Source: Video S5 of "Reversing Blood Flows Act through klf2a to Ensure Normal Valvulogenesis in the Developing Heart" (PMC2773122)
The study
The authors film blood flow in the hearts of living zebrafish embryos, alter that flow by several means (antisense morpholinos, a drug, temperature), and test what this does to heart valve formation. One approach aims to change blood viscosity using morpholinos against gata1 and gata2, two genes that control early blood formation.

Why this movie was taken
It belongs to the blood cell count made outside the heart. Blood cells travelling in an eye capillary are filmed at 48 hours after fertilization. Top panel: control embryo. Bottom panel: embryo injected with gata2 morpholino. The images are greyscale and look like transmitted light, with no fluorescent marker mentioned; the imaging mode for this movie is not stated. For the count, the authors scored cells crossing a virtual line during the same time window in both conditions. The printed clock runs from 0 to 985 ms over 96 frames, about 10 ms apart. A scale bar is drawn, but its length is not given.

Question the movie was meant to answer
How does the number of blood cells passing through the eye capillary compare between the control and the gata2 morpholino embryo?

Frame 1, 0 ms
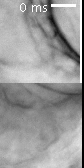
The system is the early circulation of a zebrafish embryo two days after fertilization, sampled in a fine vessel of the eye. The heart drives plasma and blood cells through endothelial tubes. At this age most circulating cells are known to be primitive erythrocytes, nucleated and still maturing, and in vessels this narrow they typically pass nearly in single file, so they can be counted one by one. Gata2 supports the blood progenitors that produce them, and its knockdown has been used to lower haematocrit and blood viscosity (PMC4894956). That would change the shear forces felt by the endocardial cells that build the valve. The eye count tests the first link in that chain, although cells crossing a line depend on flow speed as well as cell concentration.

In the control, faint paired lines beside a dark, curved ocular boundary, perhaps the lens edge, probably mark vessel walls, and some dark patches between them could be blood cells. The gata2 morphant shows curved outlines near the eye boundary, with a gap between them, and farther out a long arched contour that could be a vessel wall. A slightly darker stretch lies on that arch, perhaps a cell. Without a label, refraction and absorption make the contrast, so stationary tissue can mimic a cell and only movement will separate them. In a control heart of similar age filmed for this study two beats take about 840 ms, so the 985 ms record should span about two.

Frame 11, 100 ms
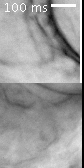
The control heart is driving blood through a channel pressed against the dark ocular boundary. A dark body, most likely a primitive erythrocyte or its contact with a neighbour, slides along that boundary's outer side from 0 to 100 ms, covering somewhat less than one scale bar. By 100 ms another dark patch sits near where the first began, probably the next cell in the file. Faint cells also drift along a stream beyond the junction by about half a scale bar. The outlines between the fainter paired lines creep about a quarter of a scale bar in the opposite direction, so that vessel may carry a slower counter-running file.

The gata2 morphant also has flow with cells in it. A dark body, very probably an erythrocyte, runs down the outer part of the arched contour by a little over one scale bar in the first 30 ms and has left by about 50 ms, which identifies the arch as a perfused vessel. From about 40 ms a second dark body enters inside the curved outline near the eye boundary and creeps about half a scale bar by 100 ms. Knockdown has therefore not emptied the circulation; whether it has thinned it needs a longer count.

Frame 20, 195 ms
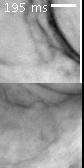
The control heart keeps a file of cells moving along the ocular boundary. The body seen upstream at 100 ms, probably a primitive erythrocyte, has slid toward the far end of the channel by about 165 to 185 ms, and another dark bulge advances only slowly in the upstream part by 195 ms. Flow as a whole is not slackening, because cells in the stream beyond the junction cover about half a scale bar in this interval and, if anything, gain speed. The upstream slowness is therefore probably local, for example a wider lumen or a stretch running partly along the line of sight. Between the fainter lines the outlines still creep the other way.

In the gata2 morphant, the second cell keeps creeping inside the curved outline until about 145 ms, then speeds up and enters the gap between the two darker outlines. Its edge bridges the gap as a thin arch by 185 to 195 ms. Successive positions along one course, more than a scale bar in all, mark a travelling erythrocyte and not a wall moving with the pulse. The vessel ahead of it is clear, so cells here are far apart, whereas in the control they follow closely.

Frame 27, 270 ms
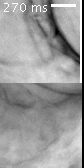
The control heart is still pushing cells through the boundary channel. The bulge that lingered upstream, probably a primitive erythrocyte, moves down the ocular boundary by about 215 to 225 ms. By 250 ms another dark body appears upstream, and by 270 ms it too has slid along the boundary. Arrivals this close together fit a file fed by a well-stocked circulation. Beyond the junction, closely packed cells move away by about half a scale bar, and outlines between the fainter lines shift about a quarter of a scale bar in the counter-running direction.

In the gata2 morphant, the cell that bridged the gap at 195 ms leaves it within about 10 ms because it travels on. It runs out along the arched vessel and covers about two scale bars by 270 ms, fastest just beyond the gap and slower around the outer bend. The slower part could be a wider lumen, or a stretch where the vessel turns in depth. This single cell moves faster than any in the control file if the two panels share a scale, so the thinner traffic here is not explained by stagnant blood.

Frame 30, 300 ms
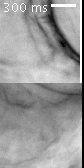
The control circulation keeps delivering cells along the ocular boundary. The dense spot left by the latest body, probably a primitive erythrocyte or the dark edge where two cells touch, hardly moves from 270 to 280 ms. It then shifts downstream to reach about half a scale bar from its start by 300 ms. Part of this acceleration is probably local, since the previous cells also sped up on leaving the same upstream stretch, but the stream beyond the junction is gaining speed as well, so driving pressure may be rising. The bulge just downstream thins as its cell moves on, and outlines between the fainter lines keep shifting the other way.

In the gata2 morphant, the same cell rounds the bend and continues along the outer limb of the arched vessel, by about 0.7 scale bar in 30 ms. No second cell follows it through the gap. The long empty stretch behind it is the clearest sign so far that erythrocytes are sparse in this vessel, even though flow is brisk.

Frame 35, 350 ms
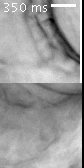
The control blood is speeding up, although one part of the file looks slow. The dense spot at 300 ms, likely one primitive erythrocyte or the contact between two, runs to the end of the boundary channel by about 320 ms, rounds the turn at the junction and by 350 ms is entering the stream beyond it. The boundary channel and that stream are therefore one continuous path. Farther along the stream, cells cover about 0.6 scale bar in these 50 ms, faster than at the start. A second dark spot, probably marking the next cell, becomes distinct upstream at 320 ms and barely advances, so its delay must be local to that stretch and not a fall in heart-driven pressure.

Rounded outlines between the fainter lines become clearer and shift about a third of a scale bar away from the junction. They are probably cells carried in a counter-running branch.

In the gata2 morphant, the cell reaches the far end of the arched vessel and leaves view by about 345 ms. The vessel is then empty. The rounded edge on the fixed patch does not travel and is not a cell.

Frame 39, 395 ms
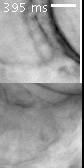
The control circulation is near its fastest so far. The dark spot upstream in the boundary channel, likely a primitive erythrocyte or its contact with the next cell, creeps until about 375 ms, then moves faster and fades as it goes. By 395 ms it has covered a little under half a scale bar. Cells farther down the stream beyond the junction cover about half a scale bar in the same 45 ms without a pause, so the creep belongs to that upstream stretch. The dark patch that appears beyond the junction by 375 ms is the cell that rounded the turn, now moving down the stream.

Between the fainter lines, two pale, rounded outlines move about a third of a scale bar away from the junction, opposite to the boundary file. Both shift together while keeping their spacing, which fits a file of cells in a counter-running vessel better than a change of focus.

In the gata2 morphant, the arched vessel stays empty throughout. The rounded edge on the fixed patch fades in place. A gap this long fits cells spaced widely in the plasma, although the plasma itself cannot be seen.

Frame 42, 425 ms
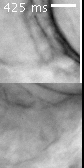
The control heart is still driving the boundary file, while the neighbouring vessel carries cells the other way. The trailing end of the dark bulge against the ocular boundary slides downstream from 395 to 425 ms and leaves a paler space behind it. One or more primitive erythrocytes have therefore probably moved on, and the next has not yet filled the gap.

Between the fainter lines, the pale outline nearest the junction shifts about a quarter of a scale bar away from it, and the outline ahead moves the same way and fades. A second pale area appears behind by 425 ms. Several outlines moving together support a counter-running file better than one cell changing shape. Beyond the junction, the dark patch, probably the cell that came round the turn, continues along the stream and away from the boundary channel.

In the gata2 morphant, the arched vessel remains empty and the fixed patch stays in place. With one cell gone and none yet following, the spacing between cells is much longer here than in either control vessel.

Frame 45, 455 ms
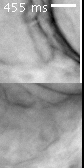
The control vessel between the fainter lines now holds primitive erythrocytes end to end, still moving away from the junction. Its outlines shift by about a fifth of a scale bar, and a rounded outline closes the end nearest the junction. A dark edge with a pale bar sharpens across the far end by 445 to 455 ms, as two abutting cells would produce, but it hardly follows the outlines. It could instead be where another cell or vessel overlaps this one, so I do not use it to judge direction.

Against the ocular boundary, the dense trailing bulge of 425 ms thins into a more even band, consistent with its cell leaving and another filling behind. Beyond the turn, a dark spot that came from this file travels steadily away, about a third of a scale bar in 30 ms, so both directions of flow are sustained at once.

In the gata2 morphant, no cell enters the arched vessel. The rounded edge returns to the fixed patch and again stays put, which fits shifting tissue or focus.

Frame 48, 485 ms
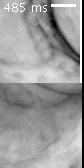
The control circulation is showing successive cells in the stream beyond the junction. The leading dark spot keeps the same course and moves a little over a third of a scale bar in 30 ms. By 465 ms a second, fainter spot is following it, and by 485 ms another dark patch edged by paler areas lies near the junction. These are probably primitive erythrocytes delivered round the turn by the boundary file, and their shared direction and spacing favour flow over shifting tissue.

Against the ocular boundary, a dense bulge builds upstream from 465 to 485 ms but hardly advances, much as at 195 and 350 ms. The stream it feeds keeps moving, so this is a property of that upstream stretch, such as crowding, a change in lumen width or a course in depth, and not a fall in heart-driven pressure.

Between the fainter lines, the outlines shift only about a tenth of a scale bar and soften, the slight movement still being away from the junction.

In the gata2 morphant, the rounded edge on the fixed patch fades again and no cell enters the arched vessel.

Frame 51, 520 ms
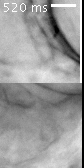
The control vessel against the ocular boundary is releasing the bulge that lingered until 485 ms. The dense spot, probably a primitive erythrocyte or its contact with the next one, creeps at first, then moves faster after 500 ms, covering a little over a quarter of a scale bar by 520 ms. It darkens as it nears a small hooked edge that barely moves, perhaps where it closes on the cell ahead. The slow passages near 195 and 350 ms were in this same upstream stretch, so each cell probably slows where the vessel bends, changes width or runs partly along the line of sight.

Beyond the turn, both spots keep travelling away from the junction, by roughly a third to almost half a scale bar, so this path remains well perfused. The patch nearer the junction condenses at 500 ms, then stretches into a faint edge, perhaps one cell turning. Between the fainter lines, pale outlines partly merge but shift about a fifth of a scale bar away from the junction.

In the gata2 morphant, no distinct cell travels along the arched vessel, now empty for about 170 ms.

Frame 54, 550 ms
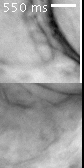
The control vessel between the fainter lines now probably holds at least two primitive erythrocytes pressed end to end. An oval outline closes at both ends by 540 to 550 ms, with a second outline against it. Both move slowly away from the junction, by a little over a tenth of a scale bar, so the counter-running file has slowed but not stopped.

Against the ocular boundary, the dense spot hardly advances after 520 ms, then fades in place by 550 ms, leaving a more even band. A contact between two cells opening or tilting could do this, as could a cell changing depth. Beyond the turn, two spots travel on, the leading one by about another third of a scale bar, so the heart has not stopped driving flow.

In the gata2 morphant, soft dark patches appear from about 530 ms on the inner side of the arched vessel and drift toward the gap, and a thin edge sharpens beside the gap. They lie off the course of the earlier cell and look out of focus. A cell in another branch or at another depth is possible, but I cannot yet count it.

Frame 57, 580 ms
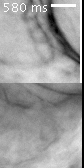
The control heart is pushing another primitive erythrocyte on along the ocular boundary. The trailing end of the dark bulge slides downstream after 560 ms, and by 580 ms the upstream stretch has thinned to a pale line between two edges. A dense spot behind it creeps about a fifth of a scale bar and slows, probably the next cell in the same slow stretch. Beyond the turn, the following spot travels about a quarter of a scale bar away from the junction and the leading one about a third. The two abutting cells between the fainter lines move on together, a little over a tenth of a scale bar away from the junction.

In the gata2 morphant, the thin edge beside the gap slides back toward the inlet of the vessel by about a quarter of a scale bar, opposite to the cell that passed earlier, and the soft patches under it drift the same way. This could be an out-of-focus cell in a joining branch, or a cell briefly carried backward. A vessel wall moving with the pulse would be unlikely to carry several marks together, but no cell passes down the arch.

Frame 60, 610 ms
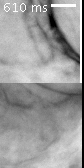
The control heart is moving a fresh primitive erythrocyte up behind the one in the slow stretch along the ocular boundary. The dense spot hardly moves until 590 ms, then slides about a third of a scale bar by 610 ms. A very dark, blunt-ended body, probably the next cell, follows more slowly, and the paler notch between them may be plasma or the curved end of a cell. This repeats the change from slow to fast at the same place, which points to the local shape or course of the vessel.

Between the fainter lines, the contact between the two cells dissolves by 600 ms, and a new cross-edge closes farther along by 610 ms. The outlines again shift a little over a tenth of a scale bar away from the junction, as before. Beyond the turn, a spot moves more than a quarter of a scale bar farther along.

In the gata2 morphant, the thin edge continues back toward the inlet by nearly half a scale bar and stops near 600 ms. Soft patches remain below the gap. Something is moving, probably a cell at another depth, but it has not entered the arched vessel.

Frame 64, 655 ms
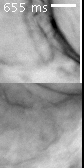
The control heart keeps feeding cells into the boundary channel, where the upstream stretch again looks slow. The dense spot ahead has dispersed into a more even dark band by 625 ms, consistent with that cell moving on. The blunt-ended body behind it, probably a primitive erythrocyte, hardly advances in 45 ms. It narrows while the paler notch in front largely fills in, so it may be reshaping against the cell ahead or turning within the channel. Crowding could add to a local constraint or to a course in depth.

Between the fainter lines, outlines shift about a quarter of a scale bar away from the junction, and a darker cross-edge appears farther along by 655 ms, in keeping with cells carried that way. Beyond the turn, a spot travels about 0.4 scale bar, somewhat more slowly per unit time than the spots between 445 and 500 ms.

In the gata2 morphant, the gap looks open from 625 ms, but the edge that had withdrawn toward the inlet turns and moves forward again from about 635 ms. This may be a cell being pushed back into the vessel; by 655 ms it has not crossed the gap.

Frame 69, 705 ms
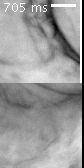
The control heart is still pushing cells through the stretch against the ocular boundary, in slow steps. The dense spot, probably where two primitive erythrocytes overlap or touch, barely advances until 675 ms. It then slides about a fifth of a scale bar by 705 ms and draws out into a narrow wedge behind the blunt end of the cell ahead. A pale, rounded outline becomes clearer beside it from 695 ms, perhaps a cell bulging against the file. Farther along the same path, beyond the turn, a spot travels about 0.4 scale bar over the interval. Between the fainter lines, a cross-edge at the far end stays put, but the outlines nearer the junction shift about a quarter of a scale bar away from it, so cells still move there.

In the gata2 morphant, a cell shoots through the arched vessel. The contour that sharpens at the gap near 665 ms is its edge, and it then covers almost two scale bars in about 40 ms to reach the outer bend by 705 ms. Behind it another dark body gathers inside the curved outline near the inlet. Erythrocytes are therefore few here, but they move quickly.

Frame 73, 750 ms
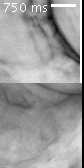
The control heart keeps pressing cells into the slow stretch against the ocular boundary. The narrow dark wedge, probably where two primitive erythrocytes meet, barely advances after 705 ms, while a fresh dark patch, likely the next cell, gathers upstream. Ahead of the wedge, the broad dark body shifts slightly downstream and thins into an even band by 750 ms, consistent with a cell moving on. The pale rounded outline beside it flattens into a strip at the same time, so it may have belonged to that cell. Beyond the turn, one spot travels about 0.4 scale bar away from the junction in 45 ms and another follows, so flow continues. Between the fainter lines, movement away from the junction has dropped to about a tenth of a scale bar.

In the gata2 morphant, the cell that reached the bend at 705 ms runs on down the outer limb of the arched vessel, by about 1.3 scale bars. The dark-edged patch inside the curved outline beside the gap stays almost still meanwhile. It is probably the next cell, waiting where the earlier one also crept, perhaps where the vessel enters this plane from depth.

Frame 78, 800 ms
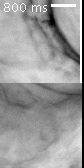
The control channel against the ocular boundary is probably delivering its next primitive erythrocyte in line. A dark edge sharpens across the channel from 770 ms, running from a dense spot that creeps less than a fifth of a scale bar. The wedge ahead stays put, then dissolves by 800 ms as the pale oval between them draws out downstream. I now read that oval as the cell body and the dark spots as its contacts with neighbours, so some "bodies" I followed earlier were probably cell ends. Beyond the turn, a spot travels more than a third of a scale bar away from the junction. Between the fainter lines, outlines shift about a fifth of a scale bar the other way.

In the gata2 morphant, the passing cell reaches the far end of the arched vessel and is leaving view by 800 ms. The one waiting near the inlet starts to move: its rounded edge advances almost half a scale bar toward the gap, mostly after 770 ms. One cell goes out as another comes in, with roughly the whole visible vessel between them.

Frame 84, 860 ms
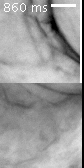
The gata2 morphant is passing its next blood cell, and its whole course can be followed. The contour that had reached the gap by 800 ms bridges it as an arch at 810 ms, as the earlier cell did near 195 ms, and shifts toward the far outline by 820 ms. It does not stop there. The dark body, very probably a primitive erythrocyte, runs out along the arched vessel and nears the outer bend by 860 ms, covering about 1.7 scale bars in 60 ms and leaving the gap open behind it. This brisk, repeated course shows persistent flow with widely spaced cells, so the shortage of cells is real in this vessel but incomplete.

In the control, cells stay packed against the ocular boundary. The dense contact creeps only about a fifth of a scale bar in 60 ms, and from 830 ms a second cross-edge forms downstream, outlining another pale cell body between contacts. Beyond the turn, a farther spot travels about half a scale bar, while one just past the junction moves more slowly. Between the fainter lines, outlines still shift away from the junction by about a quarter of a scale bar.

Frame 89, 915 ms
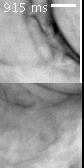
The control heart is still driving primitive erythrocytes through the slow stretch against the ocular boundary, where each may have to wait for the one ahead. The dense contact creeps only about a fifth of a scale bar in 55 ms. By 895 ms a curved edge closes in front of it, outlining a small, rounded pale body, probably the blunt front of the next cell, and this edge blurs again by 915 ms. Meanwhile the long outer edge of the cell downstream breaks up, the dark band there thins, and a pale space opens at the junction, consistent with that cell moving on. Just beyond the turn a spot advances about a quarter of a scale bar, and one farther along about 0.4. Flow on this path has slowed since mid-record but has not stopped. Outlines between the fainter lines shift slightly away from the junction.

In the gata2 morphant, the cell rounds the outer bend and slows, covering about 0.7 scale bar. Earlier cells also slowed at this bend, so its shape or depth probably matters, but this one is slower than they were, so driving pressure may also be lower. No cell follows it through the gap.

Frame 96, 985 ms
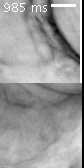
The control circulation ends the record in slower flow that affects more than one vessel. Against the ocular boundary, the dense contact between primitive erythrocytes creeps only about a seventh of a scale bar in 70 ms and shrinks. A long pale cell body becomes clearer beside it, while the pale space near the junction closes into an even band, probably as the cell ahead fills it. Beyond the turn, a spot still travels about 0.4 scale bar, well below the mid-record pace, and the outlines between the fainter lines move only about a tenth. Slowing on both paths suggests that driving pressure has fallen, in addition to the local slowness upstream.

In the gata2 morphant, the last cell leaves the bend and moves almost a scale bar along the outer limb, still in view at the end, with no cell behind it. Over the whole record, three cells round this bend and a fourth was already past it at the start. In the control stream, five strongly contrasted bodies and several fainter ones pass. That fits fewer circulating erythrocytes after gata2 knockdown. Slow flow is an unlikely cause, because the morphant's cells generally travel faster, although the two vessels may not be equivalent.

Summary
The embryonic heart drives plasma and blood cells through fine endothelial vessels of the eye. At 48 hours most of these cells are known to be primitive erythrocytes, whose progenitors depend on gata2.

In the control, cells run along the dark ocular boundary, round a turn at the junction and continue in a stream beyond it; the cell at 270 ms can be followed through the turn by about 350 ms. They creep in one upstream stretch (near 195, 350, 485 and 655 ms, and mostly after 705 ms) and speed up on leaving it. Between the fainter lines, a second vessel carries cells the opposite way throughout. In both, flow starts slowly, is fastest at about 350 to 500 ms and slows again by 985 ms. Beyond the turn the speed is about 0.6, then 1.4, then 0.5 to 0.8 scale bar per 100 ms.

In the gata2 morphant, an arched vessel carries single, widely spaced cells. One leaves by about 50 ms. One enters at about 40 ms, crosses the gap near 195 ms and leaves by about 345 ms. The vessel is then empty until a third runs through at 665 to 800 ms. A fourth crosses the gap at 810 ms and is still in view at 985 ms.

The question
The control passes more blood cells than the gata2 morphant, by roughly two- to threefold, not by an all-or-none difference. In the morphant, three cells cross a line at the outer bend, near 260, 705 and 915 ms; a fourth had already passed. In the control stream, five strongly contrasted bodies cross a line, and about five to ten if fainter ones are included.

An exact control count is unsafe, because closely packed cells and their contacts are hard to separate, and the counter-running vessel would add more. The two views may also show different vessels, from one embryo per condition. Slow flow is an unlikely cause of the lower count: if the panels share a scale, the morphant's cells average about 1.7 to 3.8 scale bars per 100 ms, faster than the control stream. Fewer cells at higher speed points to a lower cell concentration.

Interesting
1. The morphant's cells move about two to three times as fast as those in the control stream, so the fall in cell concentration may be larger than the fall in count. Thinner blood, less crowding or a different vessel could explain the speed. Low to moderate confidence. Compare the same identified vessel, with plasma tracers. Both gata1 and gata2 knockdown lower haematocrit, yet reversing flow at the valve rises in the first and falls in the second (PMC4894956), so cell number alone does not set valve flow.

2. Control flow rises and falls once over nearly the whole record, in both directions of travel, whereas a beat lasts about 420 ms in a control heart filmed for this study. A slower change in perfusion, or a slower heart in this embryo, is possible. Low to moderate confidence. Film heart and eye together for longer.

3. From 550 to 610 ms a faint edge in the morphant slides back toward the inlet with soft patches below it, then moves forward before the third cell appears. This could be a cell carried backward, or one in a joining branch out of focus. Low confidence. Track labelled erythrocytes in three dimensions.

